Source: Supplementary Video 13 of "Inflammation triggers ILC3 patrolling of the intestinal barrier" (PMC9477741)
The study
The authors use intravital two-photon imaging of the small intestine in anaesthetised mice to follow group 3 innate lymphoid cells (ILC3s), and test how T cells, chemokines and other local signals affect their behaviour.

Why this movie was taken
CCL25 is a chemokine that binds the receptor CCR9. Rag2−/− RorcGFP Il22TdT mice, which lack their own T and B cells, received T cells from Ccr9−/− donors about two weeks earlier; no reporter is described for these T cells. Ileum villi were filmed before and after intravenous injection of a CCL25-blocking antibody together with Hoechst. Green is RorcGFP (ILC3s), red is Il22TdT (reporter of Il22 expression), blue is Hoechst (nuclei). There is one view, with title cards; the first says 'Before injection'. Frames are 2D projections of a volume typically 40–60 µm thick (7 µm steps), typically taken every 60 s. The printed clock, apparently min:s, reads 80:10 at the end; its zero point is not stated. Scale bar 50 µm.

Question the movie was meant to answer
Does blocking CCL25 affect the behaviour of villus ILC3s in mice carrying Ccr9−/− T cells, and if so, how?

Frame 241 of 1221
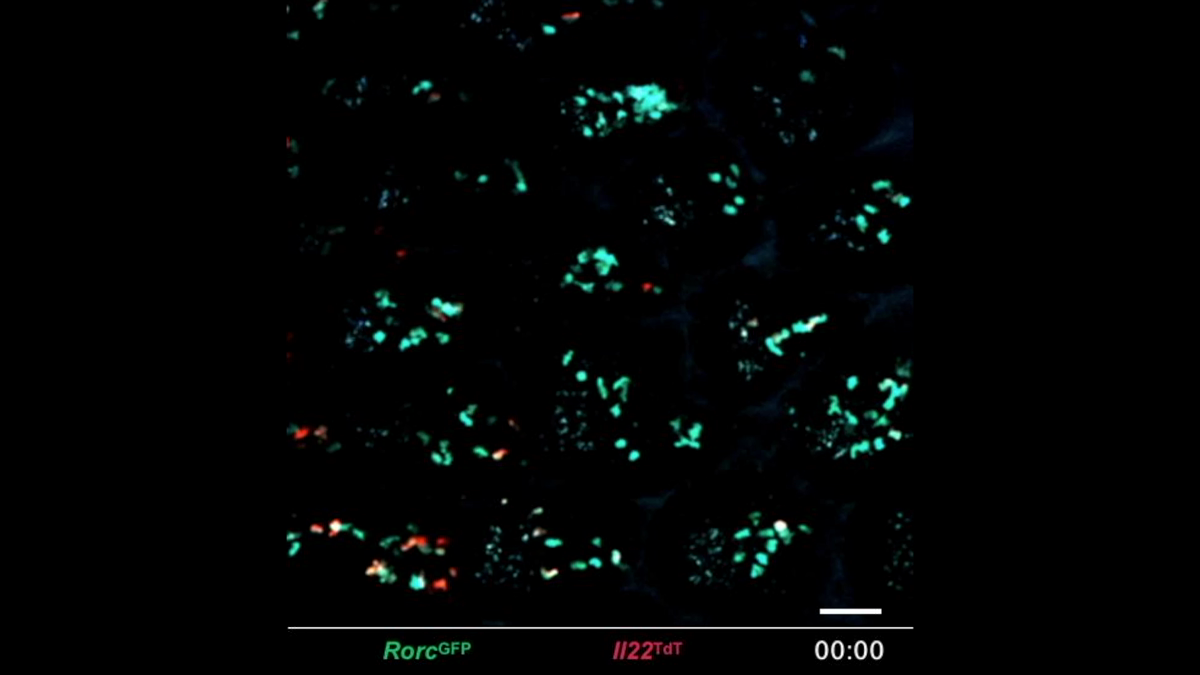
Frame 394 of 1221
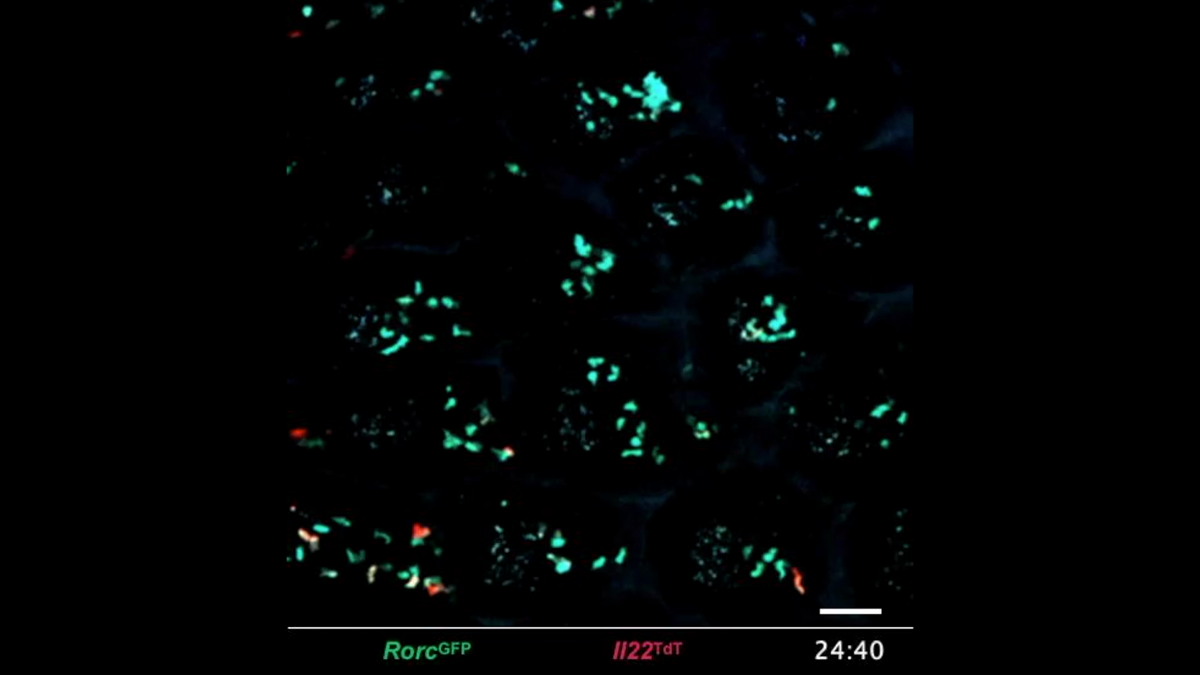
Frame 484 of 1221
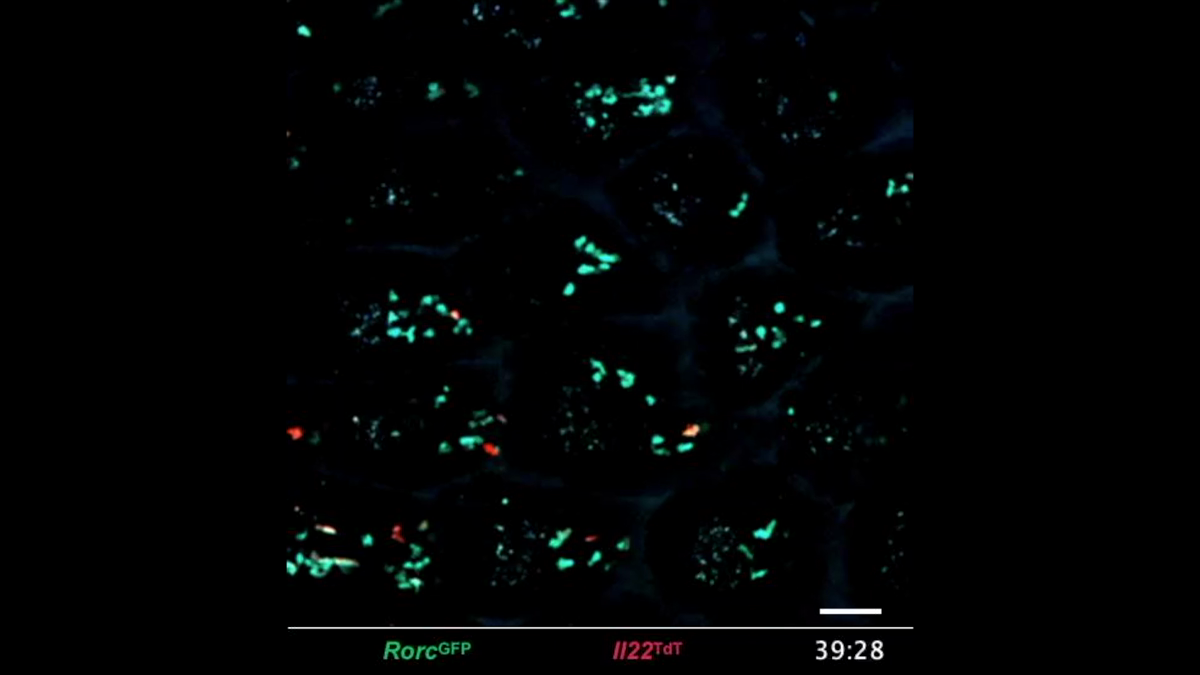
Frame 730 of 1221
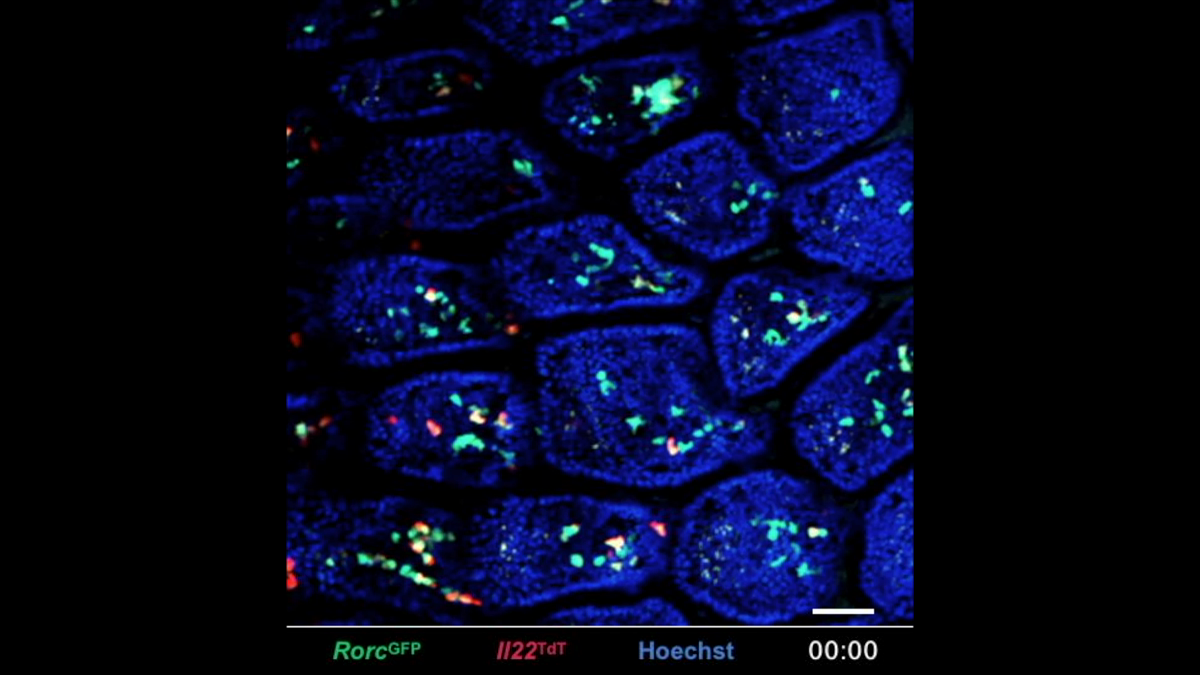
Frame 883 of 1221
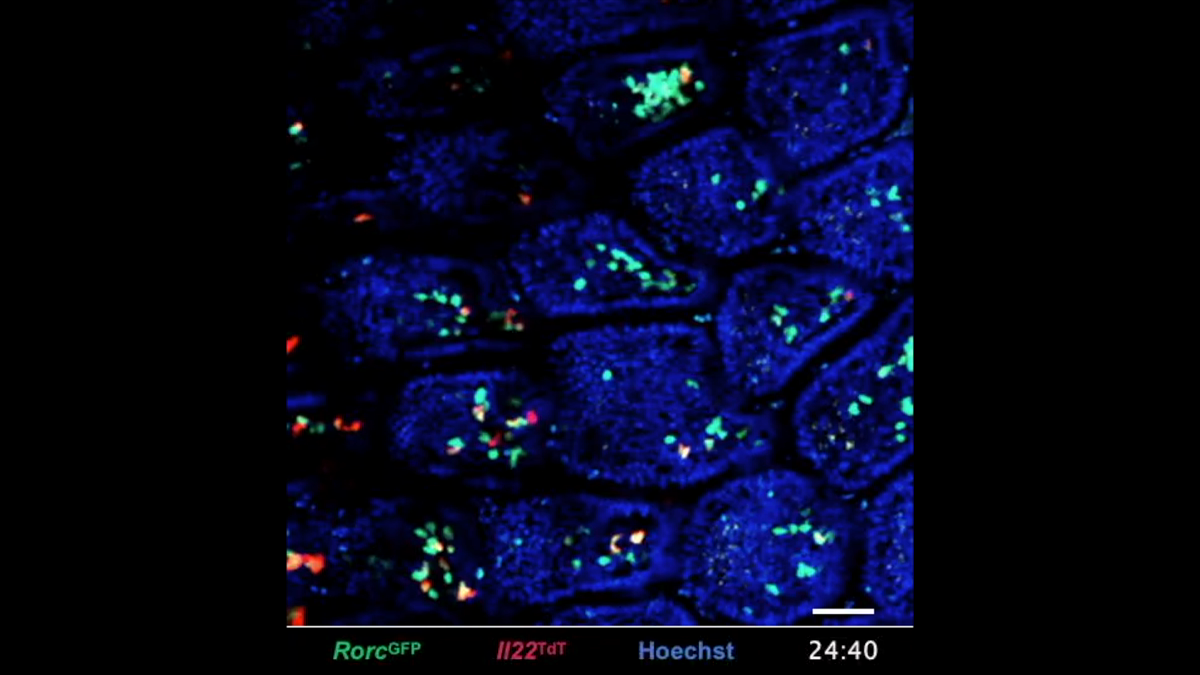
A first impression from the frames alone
The dense ILC3 cluster dissolves and later occupies the same site, then tightens under blockade. Seen: the cluster is compact from 0 to about 28 min before injection, is open at 34:32 and 39:28, is compact again at post-injection 00:00 in the same part of the villus, and becomes more compact from about 40 min to the end. Inference: the site, rather than permanent cell adhesion, may be what is stable, such as stromal or antigen-presenting cells or a lymphoid aggregate forming in the villus. The dispersal occurred while CCL25 was available, so CCL25-driven movement may compete with retention at this site.

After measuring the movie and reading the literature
A lasting gut immune-cell cluster that seems to thin
In one movie, one gut villus holds a dense cluster of ILC3 immune cells that thins before the antibody is given and shrinks afterwards, but whether cells left and came back, or only passed out of the imaged depth, cannot be decided.

The decisive tests come first: a z-stack, cell tracks and recording across injection are not available, and the one proxy for an imaging-depth shift came out against it. Across 12 villi, tissue-pattern change did not predict GFP loss (rho -0.47, p 0.12, opposite direction). So dissolution and re-forming are neither shown nor dismissed.

What is seen is one cluster. In one villus near the top of the field RorcGFP cells form a mass about 40-50 µm across. The densest site of the field lies there in 67 of 69 sampled frames (5 of 7 in the open phase) and its position shifts by about 20 px (17 µm) across recordings. Figure 5f shows it without comment. Of five other movies opened, none shows such a cluster opening and re-forming; Video 10 has one persistent, looser site after 80 minutes.

The mass is solid for about 25 minutes, is open by 33-39 minutes, is dense when the next recording starts, and shrinks late. Core GFP area falls 39% and peak disc filling drops from 0.73 to 0.51.

Three facts point to a change in what was imaged. The whole field lost 38% of its GFP area, mostly on the right. Cells leaving the core did not add GFP to the rest of the villus, which also lost some (359 to 285 px). The return coincides with a field-wide jump at a recording break. The authors corrected only XY drift. Three facts point the other way: the villus below kept 96%, short-term core changes do not follow the field, and tissue texture was most stable on the right, where GFP fell most. Cells may therefore have moved out of the volume. I put a slab shift at about 45% and real departure at about 40%.

The late contraction is a measured shape change: spread falls from about 21 px at 30-33 minutes to 14.5 px at 67-80 minutes, with a similar trend in one of seven other villi. It began before the acquisition step at 40:42. But area falls by a third and peak density does not rise: smaller, not denser.

Site versus adhesion is untested, because no cell is followed. CCL25 competition is untested too, and timing speaks against a simple version: compact for 25 minutes with CCL25 available, wider for about 30 minutes after antibody. Arrest after blockade is already reported. ILCs entering and leaving a lasting cluster are described for colonic cryptopatches (PMC4733039). What remains new is one unremarked villus aggregate, n = 1.

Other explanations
1. Slab/tissue shift, about 45%. For: field loses 38%, graded left to right; jump at restart. Against: adjacent villus keeps 96%; step changes do not agree; tissue pattern is most stable where GFP is lost most.
2. Cells really leave and the same or other cells return, about 40%. For: cells visibly rearrange; the three points above. Against: no outward gain of GFP in the villus; return not recorded; no tracks.
3. Same cells, held by adhesion, loosen briefly: inside the remaining 15%. For: same site. Against: projected area falls instead of rising.
4. CCL25-driven movement competing with retention (an explanation of rival 2): about 10%. For: opening before antibody, shrinkage after. Against: compact for about 25 min with CCL25 available; wider for about 30 min after antibody; n = 1; no isotype arm.
5. Bleaching or display scaling: unlikely (stable cell peaks).
6. Late tightening is loss of peripheral cells: not excluded (area -32%, density flat), although field GFP rises.

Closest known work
Nearest opened: PMC4733039 (passages), live two-photon imaging of Il23r-GFP Rag-/- colon: ILCs enter and exit cryptopatch clusters with little motion inside, and mobilise in colitis. Same: a lasting ILC cluster with exchange. Differs: colon cryptopatch, no CCR9/CCL25. Left as new here: only an unremarked dense, lasting cluster in an ileal villus of one movie; opening and re-forming are not established. 
PMC9477741 (source, opened): ILF ILC3s clustered and poorly motile. 
PMC9018819 (passages): Ccl19+ reticular fibroblasts under cryptopatches/ILFs, with RORC+ ILC3s; static. 
PMC5772175 (abstract only): GPR183/oxysterol placement of ILC3s in cryptopatches. 
PMC6413488 (abstract; keyword read without match): ILC3 distribution and SILT formation. No transient villus ILC3 cluster was found in five searches.

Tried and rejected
Tissue-pattern change as proof of a depth shift: failed over 12 villi, opposite direction (rho -0.47, p 0.12); the cluster box's best shift also hit the search limit, so this is a weak test. Bleaching (stable peaks). Threshold effect (same at 80-200). Step at 40:42 as sole cause of tightening (Rg already falling). Convex-hull solidity as openness: noisy (0.47-0.83 pre). Frame-to-frame self-correlation: rises late in core and field, fits arrest, but Hoechst display affects it. Single-cell tracking was not attempted: cells merge and saturate in projection at 74 s.

